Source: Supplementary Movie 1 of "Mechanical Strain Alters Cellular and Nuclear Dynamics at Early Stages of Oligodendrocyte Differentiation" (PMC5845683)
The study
The authors culture oligodendrocyte progenitor cells from neonatal rat cortex on fibronectin-coated elastic PDMS plates, switch them to differentiation medium, and either hold the plate at a constant 10% tensile strain or leave it unstrained. They follow the nucleus, cell migration and cytoskeleton over the first 48 h.

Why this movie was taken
To show typical live nuclei in each condition. Green is H2B-GFP, a fluorescent histone that labels chromatin; the red line is the nuclear outline computed in MATLAB. There are six panels, one nucleus each: top row no strain, bottom row 10% strain; columns from left to right are 1, 24 and 48 h post-induction (P.I., time since the switch to differentiation medium, when strain was also applied). Confocal microscope with open pinhole, 100X objective, one frame every 30 s; the printed clock runs from 0.0 to 27.0 min (legend: 30 min in total). Scale bar 5 µm.

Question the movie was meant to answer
How do the outline and projected area of the nucleus behave over about half an hour in each condition, and do they differ with strain or with time since induction?

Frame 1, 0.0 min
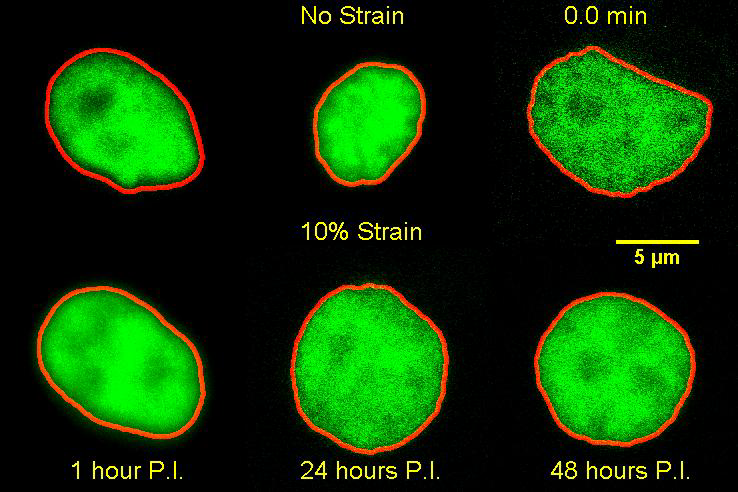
Each panel shows the nucleus of one living oligodendrocyte progenitor, a cell that leaves the cycle, compacts much of its chromatin and becomes a myelinating oligodendrocyte. The nucleus is a mechanical body. Chromatin and the lamina under the envelope resist deformation, while actomyosin, microtubules and their motors pull and push on it, partly through LINC complexes that span the envelope. In HeLa cells the nuclear outline flickers, and this is damped by ATP depletion or by inhibiting myosin II or microtubules; drug-induced chromatin condensation raises it instead (PMC10338514), so compaction need not quieten an outline. In these progenitors, 10% strain stretched nuclei by about 10% along the strain axis within 10 min (PMC5397481). The movie asks whether differentiation and sustained stretch alter the balance of force and resistance.

All six nuclei are in interphase: H2B-GFP fills each one without condensed chromosomes, and the histone-poor pockets are probably nucleoli. The unstrained nuclei are less regular, with a small bulge at 1 h and one flattened side at 48 h, perhaps where cytoskeleton or a neighbouring structure presses; a faint H2B-GFP haze lies beyond that side. The unstrained 24 h nucleus is the smallest, about 6.5 by 7.5 µm. Under strain the 1 h nucleus is oval, whereas those at 24 and 48 h are nearly round and 9–10 µm across. These are different cells, so size and shape here cannot establish a strain effect, and a single frame says nothing yet about fluctuation.

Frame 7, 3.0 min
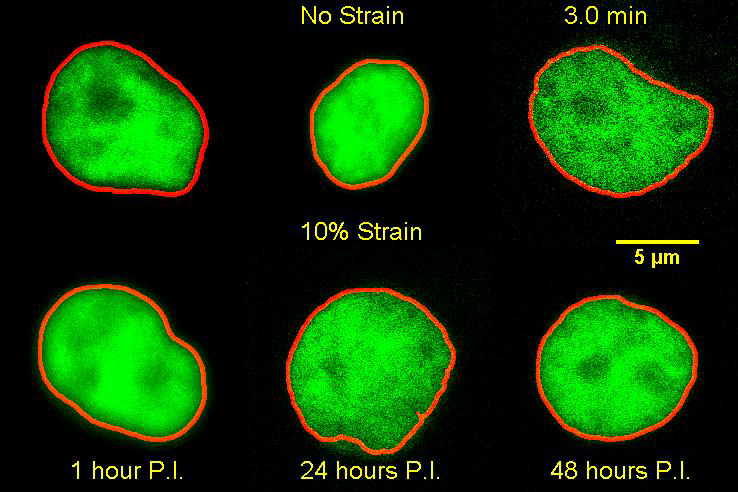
Both nuclei at 1 h deform within minutes, as expected of soft bodies under uneven, changing cytoskeletal forces. The unstrained one loses its small bulge by 1.0 min, then broadens as one flank straightens and a blunt corner forms, its projected area rising from about 60 to 72 µm². Its histone-poor pocket widens and shifts inward, so the interior probably deforms or tilts along with the envelope. The strained 1 h nucleus dents on one flank: a faint dip at 0.5 min relaxes, then returns at 2.5 min and is deeper by 3.0 min, while the opposite side holds. Such a local dent suggests a transient push, perhaps from actin or microtubules, neither of which is labelled.

The strained 24 h nucleus probably rotates: its chromatin pattern and main histone-poor pocket turn together by about 30° while the outline stays roughly round. Its jagged notches lie where H2B-GFP is dim and continues beyond the traced edge, so they are probably tracing errors.

The 48 h nuclei change less; the unstrained one's flat side only becomes slightly concave, consistent with a persistent neighbouring load. The unstrained 24 h nucleus looks slightly larger but also blurrier, so focus may contribute. No strain effect is evident yet.

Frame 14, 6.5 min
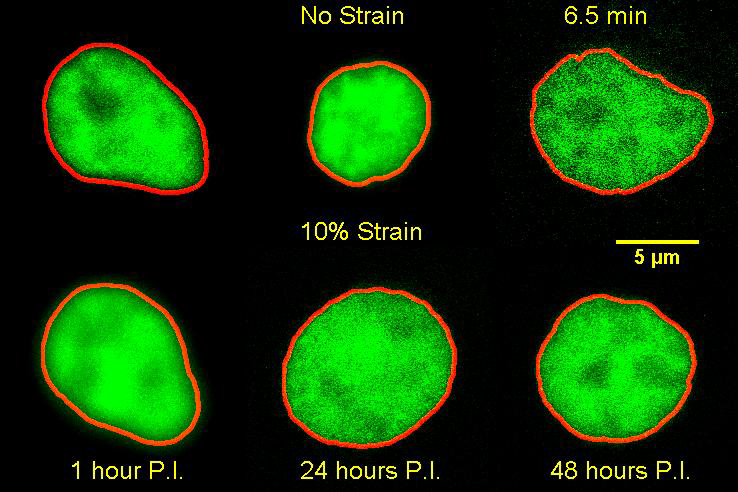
Dents in the 1 h nuclei reverse within minutes, so much of this deformation is recoverable, as expected of an elastic chromatin-lamina body once a local push eases. The strained nucleus keeps its dent to 4.0 min, has lost about half its depth by 5.0 and all but a trace by 6.5, leaving a straight flank and a tapered end. The unstrained nucleus dents on the corresponding flank at 5.0 min, smooths by 6.0 min and ends as a narrower teardrop, so its net shape still drifts.

The strained 24 h nucleus keeps rotating: one histone-poor pocket moves down as the opposite one moves up, by another 30–45°, which makes at least 60° since the start, though tilting could contribute. In other cells, dynein pulling along microtubules turns nuclei this way. Its jagged notches vanish by 4.0 min, supporting a tracing error.

The unstrained 24 h nucleus rounds up at 6.5 min as its chromatin texture sharpens, so refocusing or tilt may contribute. Both 48 h nuclei keep their overall shape and the unstrained one its concave side; their fine edge jitter is within tracing noise.

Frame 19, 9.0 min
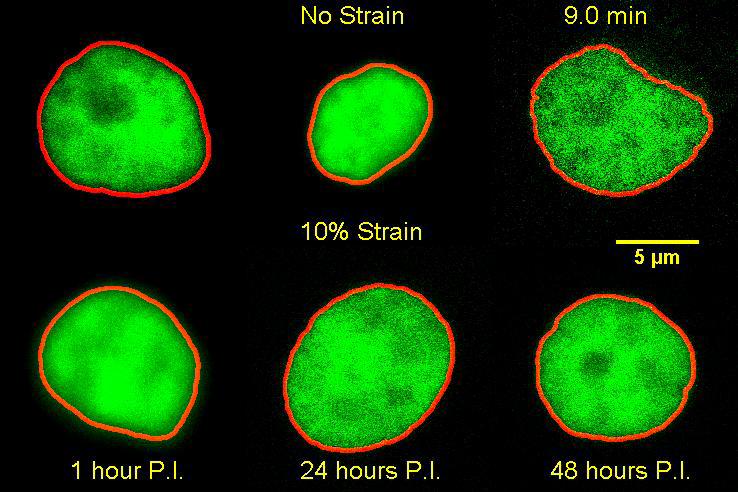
Both 1 h nuclei now lose their taper and fill out, so the narrowing seen earlier was also largely reversible. The unstrained teardrop draws in its pointed end and widens from about 7.5 min, becoming a blunt, rounded body by 9.0 min. The strained nucleus pushes out its straight flank by 7.5 min and keeps only a corner at one end. An eased cytoskeletal load on soft chromatin and lamina would explain this, though active pulling or tilt could also broaden the profile.

The unstrained 24 h nucleus does the opposite: one side flattens by 8.5–9.0 min, turning it from round to oval, so its mechanics are not quiet either. In the strained 24 h nucleus, the histone-poor pockets turn another 25–35° in the same sense, about 95° since the start. The long axis steepens by only about 15°, so the interior is turning further than the outline, supporting real rotation; a pocket sharpening near the lower edge suggests some tilt too.

The 48 h nuclei still hold their overall shapes, the unstrained one keeping its concave side. The unstrained 1 h outline is the most restless, shifting by about 6% of its area every 30 s against about 3% in the strained 1 h nucleus, whose changes are slower. With one cell each, this hints at a strain difference but cannot establish one.

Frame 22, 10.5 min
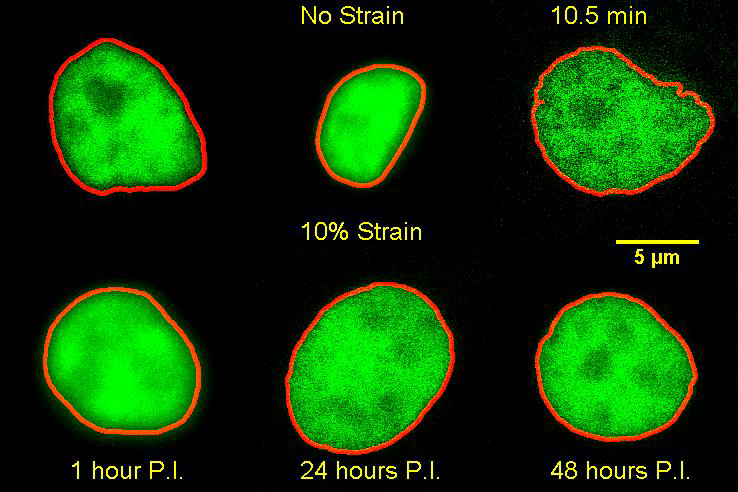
Cytoskeletal forces probably keep loading the unstrained nuclei. At 1 h, the nucleus narrows again from about 9.5 min: its flanks straighten, its ends sharpen into corners and its lower side flattens, so its projected area falls by about an eighth. At 24 h, the flattened side lengthens and steepens, turning the oval into a D about 0.7 µm narrower by 10.5 min. H2B-GFP brightens toward that face while a dimmer pocket appears opposite. Local chromatin crowding could explain this, but faint H2B-GFP remains outside the flat face, so part of the nucleus has probably tilted out of focus there.

The strained 1 h nucleus instead withdraws its remaining corner by 10.0 min and rounds up, as expected if a local load eases; its pockets have blurred, so focus is drifting too. The strained 24 h nucleus stops rotating: after about 9.0 min its pockets stay within a few degrees and its outline holds, so the turning torque has eased or is now balanced. The strained 48 h nucleus gains only a slight taper as its pockets change contrast, perhaps through tilt; the unstrained one's new notches are probably tracing errors.

The unstrained 24 h nucleus is now about as mobile as the unstrained 1 h one, unlike its strained counterpart, although one cell each cannot establish a strain effect.

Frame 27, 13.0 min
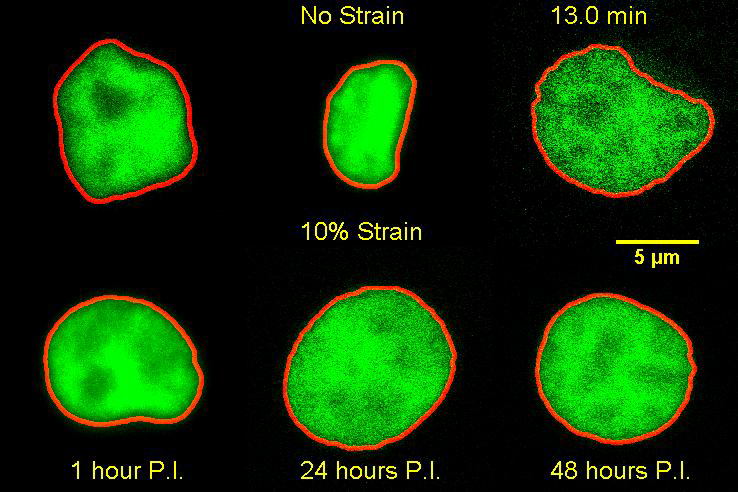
The unstrained 24 h nucleus probably tilts or is shoved abruptly. Its D shape leans further over until 12.0 min, then within 30 s the flat face swings upright and turns concave, leaving a kidney shape about 5.5 µm wide by 13.0 min. Its chromatin texture sharpens and the faint H2B-GFP outside its flat face vanishes in the same step, so rolling or refocusing probably adds to any real indentation.

The unstrained 1 h nucleus is probably loaded at several sites at once: one flank dents by 11.5 min and refills by 12.0 min as the lower corner draws in, leaving a pentagon with slightly concave sides. The strained 1 h nucleus flattens below by 12.5 min and dents there by 13.0 min. Its chromatin pattern changes abruptly at 12.5: blurred pockets become sharp and the haze around the nucleus halves, although the outline hardly jumps. A new focal plane or a tilt is therefore likely, and the dent may partly be a different level of the same nucleus coming into view.

The strained 24 and 48 h nuclei keep smooth outlines while their pockets shift or fade. The unstrained 48 h nucleus's concavity deepens slightly; its notches vanish by 11.0 min, supporting tracing error. Substrate strain does not keep the 1 h outline fixed, but how much of this change is true deformation stays open.

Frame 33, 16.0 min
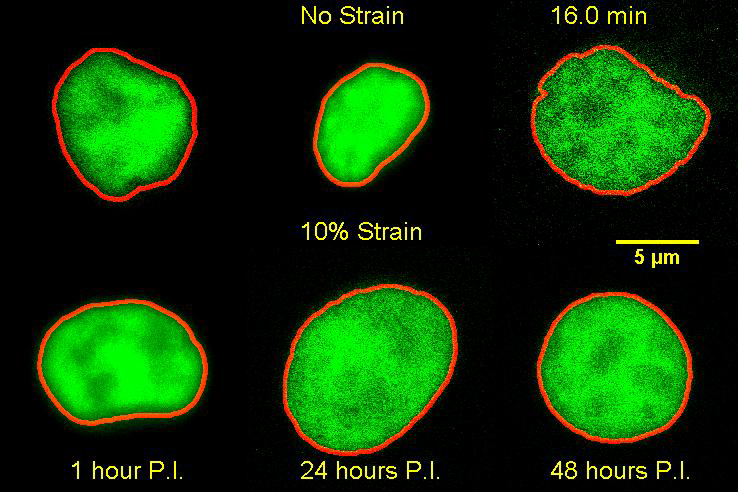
The unstrained 24 h nucleus rocks about as fast as the 30 s sampling can resolve. Its flat face leans at 13.5, 14.5 and 15.5 min and stands more upright at 14.0 and 15.0, swinging roughly 10° each time with little change in area, before it refills to a fuller, leaning oval of about 8.2 by 5.7 µm at 16.0 min. This reversibility argues against a single lasting shove at 12.5 min; rocking or rolling, perhaps by motors or actomyosin, fits better. Because it alternates from frame to frame, the true period could be shorter, and small errors in aligning the nucleus could add to it.

Dents also migrate around the 1 h nuclei. The unstrained one indents on one flank at 14.0–14.5 min, refills by 15.5, then indents lower down at 16.0. The strained one keeps its lower dent but lengthens sideways and flattens above, and that dent is shallower by 16.0 min; its sharp pockets turn together by some 15–20°, so the whole nucleus is probably rotating slowly.

The strained 24 h nucleus lengthens obliquely from about 14.5 to 16.0 min, its area rising by almost a tenth, so it is not mechanically static; slow load or tilt could explain this. The strained 48 h nucleus becomes nearly circular. The unstrained 48 h nucleus keeps its shallow concavity, which varies only within tracing noise.

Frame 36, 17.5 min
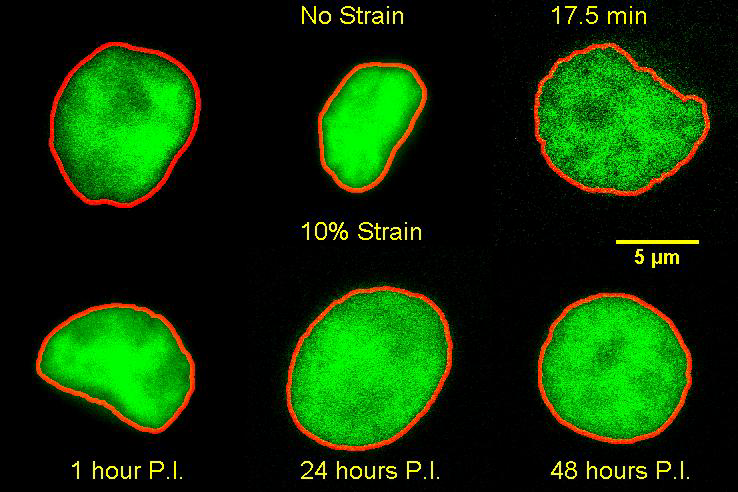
The strained 1 h nucleus is either struck by a strong local load or rolls over, its fastest change so far. Its lower dent has smoothed out by 16.5 min, and a new dent opens on the opposite flank at 17.0. Within the next 30 s that dent refills while the lower flank is lost, leaving a comma shape with about one-sixth less projected area. The H2B-GFP edge follows the outline and the vacated area is nearly dark, so this is not a tracing error. The whole chromatin pattern is replaced in the same step and the pocket beside the lost flank disappears. A local push would distort the pattern there and spare the rest, so rolling or a change of focal plane is at least as likely as collapse. Lost projected area need not mean lost volume, because the nucleus could thicken out of plane.

The unstrained 1 h nucleus refills its lower dent by 16.5 min, then lengthens. Its main pocket loses contrast and moves from one shoulder to the top, so the interior is probably starting to turn. The unstrained 24 h nucleus narrows and its flat face turns slightly concave, continuing its fluctuation. The unstrained 48 h nucleus keeps its shallow concavity. The strained 24 h nucleus loses most of its brief oblique lengthening, and the strained 48 h nucleus stays nearly circular.

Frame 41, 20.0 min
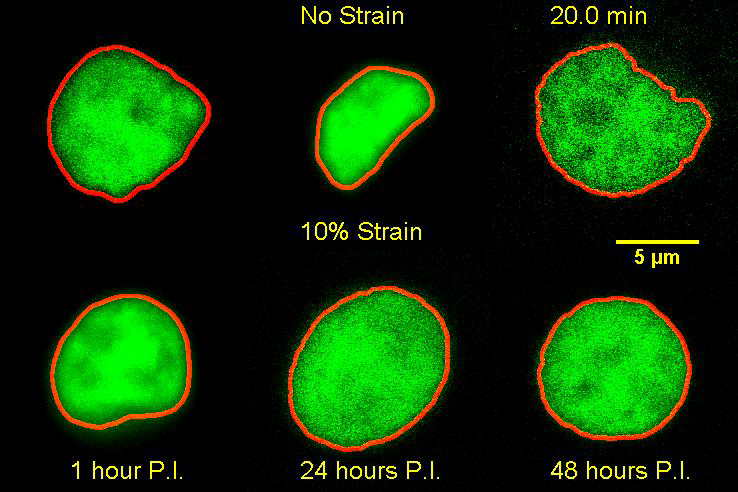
The strained 1 h nucleus switches between shapes rather than drifting. It holds the comma from 17.5 to 19.5 min while its area creeps down by another tenth, then within 30 s withdraws its pointed end and refills the lost flank, becoming a dome with a shallow lower dent and regaining a little over half of its lost area. A load held for two minutes and then released would fit, with soft chromatin and lamina recoiling. However, the histone-poor pockets return in a new arrangement, and faint H2B-GFP lies outside the traced edge before and after the jump. Part of the nucleus is therefore probably out of focus, which strengthens rolling or tilt over a pure local push.

The unstrained 1 h nucleus probably rotates: its main pocket travels from the top to one side, by about 50° between 17.5 and 20.0 min, and the rest of the chromatin pattern turns the same way. Meanwhile it dents briefly on its upper flank at 18.0 min and draws out a corner by 19.5 on the side toward which the pocket moves. The unstrained 24 h nucleus holds its shape until its flat face leans over at 20.0 min, another abrupt rocking step.

The unstrained 48 h concavity deepens slightly, to about 0.6 µm. The strained 24 h nucleus holds its shape, and the strained 48 h outline stays round while its pockets shift slightly, perhaps through slow rotation or tilt.

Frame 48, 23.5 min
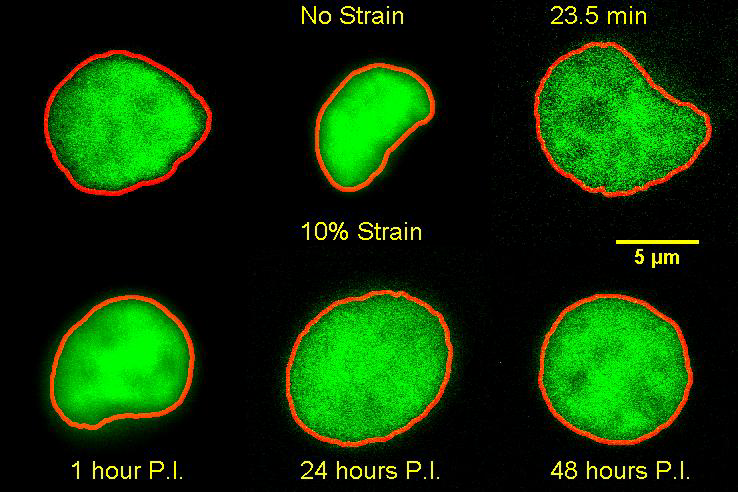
Cytoskeletal load on the unstrained 1 h nucleus probably shifts from site to site. Its corner withdraws by 21.0 min, leaving a taller, rounder body, then returns by 22.0 as the nucleus shortens and widens, ending as a blunt teardrop at 23.5. The renewed corner is at first dim in H2B-GFP and fills by 23.5. Chromatin may lag behind the envelope there, but a thin or out-of-focus edge tilting into view would look the same.

The unstrained 24 h nucleus keeps rocking: its flat face leans further by 21.0 min, stands up at 21.5, leans furthest at 23.0 and comes partly upright at 23.5, swings of about 10–15°, while the face turns more concave and its area hardly changes. Turning without area loss points to rocking of the whole nucleus more than to squeezing. The unstrained 48 h concavity smooths but stays about 0.6 µm deep, as under a steady load.

The strained 1 h nucleus keeps and slightly deepens its lower dent while its pockets sharpen and then blur and the haze around it grows, so tilt or focus drift remains likely. The strained 24 h nucleus only flattens modestly, with a brief reversal at 23.0, and its 48 h counterpart stays nearly circular.

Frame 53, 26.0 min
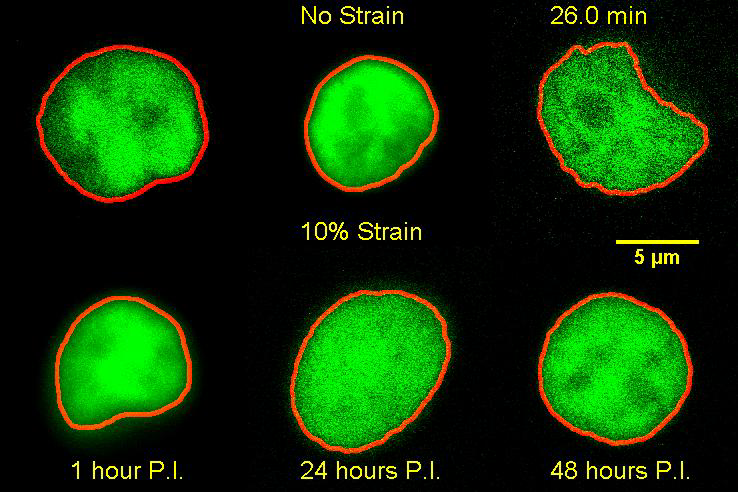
The unstrained 24 h nucleus probably rolls back into the focal plane rather than simply relaxing. Its concave face deepens by 25.0 min. Then, within the last 30 s, it becomes almost round, about 8 µm across and a quarter larger in projected area, with histone-poor pockets newly visible. Faint H2B-GFP beyond the traced concave edge had brightened between 23.5 and 25.5 min, reaching about a third of its level after the jump, so part of the nucleus was there but too dim to be outlined. Much of its apparent area loss since 12.5 min may therefore reflect orientation, though a released indentation could contribute.

The unstrained 48 h nucleus is indented more strongly: between 23.5 and 25.5 min its concavity deepens from about 0.6 to 1.0 µm and its area falls by about 6%. The haze of H2B-GFP beyond that flank is brighter than at the start. It could be an out-of-focus neighbouring nucleus pressing there, or a lobe of this nucleus leaving the focal plane.

The unstrained 1 h nucleus withdraws its sharpened corner between 24.0 and 24.5 min and rounds up, then dents on its lower flank by 26.0. Its chromatin separates into brighter and dimmer regions, so its interior again moves or tilts with the envelope. Under strain, the 1 h nucleus keeps its dent without returning to the comma, the 24 h nucleus lengthens obliquely, and the 48 h nucleus remains nearly circular.

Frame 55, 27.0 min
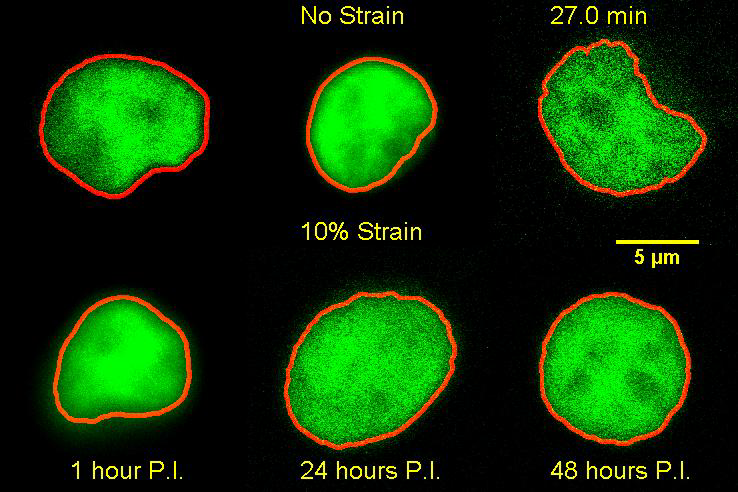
The unstrained 1 h nucleus is probably being indented again. The dent on its lower flank deepens steadily from 26.0 to 27.0 min, from about 0.3 to 0.55 µm, while its upper side lowers and the adjoining end squares off, so its projected area falls by about a tenth. H2B-GFP follows the new edge and the histone-poor pocket stays in view, favouring real deformation over tilt here.

The unstrained 24 h nucleus flattens on its dimmer flank, which becomes slightly concave, so its rounding was not a final relaxation. The unstrained 48 h nucleus keeps its deep indentation. Under strain, the 1 h nucleus makes its lower dent shallower as its top tapers, the 24 h nucleus leans its long axis over, and the 48 h nucleus stays circular as its pockets sharpen.

Over 27 min, the unstrained 1 and 24 h nuclei were the most restless, their outlines typically shifting by about 7% of their area every 30 s. The other four shifted by only 3–4%, the strained 1 h nucleus changing mainly by slow drift and two abrupt jumps. Stiffer chromatin or lamina, or weaker cytoskeletal forcing, could explain the quieter outlines, but one cell per condition cannot establish it.

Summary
The nucleus's outline reflects a balance between cytoskeletal forces and the resistance of chromatin and lamina. Only chromatin is labelled, so the forces are inferred. The unstrained 1 h nucleus dented, refilled and sharpened at shifting sites throughout, and its interior probably rotated between about 16 and 20 min. The strained 1 h nucleus dented by 3.0 min, rounded up by 10.0, became a comma at 17.5 and partly recovered at 20.0. Local loads on a soft, partly elastic body would explain the dents; the comma jumps replaced its whole chromatin pattern, so rolling or a focus change probably contributed.

The unstrained 24 h nucleus flattened from about 8.5 min, became kidney-shaped at 12.5–13.0, rocked on and off until 23.5, then became almost round at 26.0, probably partly by rolling. The unstrained 48 h nucleus kept one concave side, which deepened mainly between 23.5 and 25.5 min. The strained 24 h nucleus rotated for 9 min, stopped, and later lengthened modestly, while the strained 48 h nucleus stayed nearly circular. None entered mitosis.

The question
Partly. All six outlines change, but by different amounts. From one frame to the next, the unstrained 1 and 24 h outlines typically shift by about 7% of their area, the other four by 3–4%. So at 1 and 24 h these strained nuclei are the quieter ones, while at 48 h the two conditions are similar (3.7% unstrained, 2.7% strained). Without strain, the restlessness is gone by 48 h; with strain, it is low from 1 h.

Projected area tells a different story for the strained 1 h nucleus. It slides from about 67 to 60 µm² by 17.0 min, drops to 50 at the comma and ends near 49, about a quarter smaller than it began. The unstrained 24 h area falls to 32 µm² and ends at 46, larger than its initial 38. The unstrained 1 h area ranges from 59 to 76 µm². The unstrained 48 h area loses about a tenth, mostly late; strained 24 and 48 h areas vary within about 5–8% of their means. One cell per condition, tilt, focus drift and tracing errors prevent a firm conclusion. Many cells are needed: in earlier work, strained progenitor nuclei imaged within 3 h were on average more elongated and ruffled than unstrained ones (PMC5397481).

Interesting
First, some nuclei jump between shapes within 30 s and hold them: the strained 1 h comma lasts from 17.5 to 19.5 min. The vacated area is nearly dark, so tracing did not create the comma, but the chromatin pattern changes wholesale at both jumps, which a local push would not do. I am confident of the jumps, not their cause. Fast three-dimensional imaging with a labelled envelope would separate volume, orientation and indentation.

Second, the unstrained 48 h nucleus is indented at the same site throughout, from about 0.3 µm deep to about 1 µm. A faint haze of H2B-GFP beyond this flank roughly doubles in brightness, so an out-of-focus neighbouring nucleus may press there; a centrosome, microtubule bundle or actin structure, or a lobe of the same nucleus out of focus, could also explain it. The indentation is clear; its source is a guess. A z-stack with the neighbour and cytoskeleton labelled, then depolymerising actin or microtubules separately, would test it.

Third, the strained 24 h nucleus's interior turns about 95° in 9 min, roughly 10° per minute, and then stops, so a quiet outline need not mean absent forcing. The pockets turned further than the long axis, and the unstrained 48 h pattern did not turn at all, so rotation is likely, though tilt may add. The panel shows no other part of the cell to refer it to. Tracking a nucleolar marker in three dimensions, with dynein or LINC disruption, would test motor-driven turning.

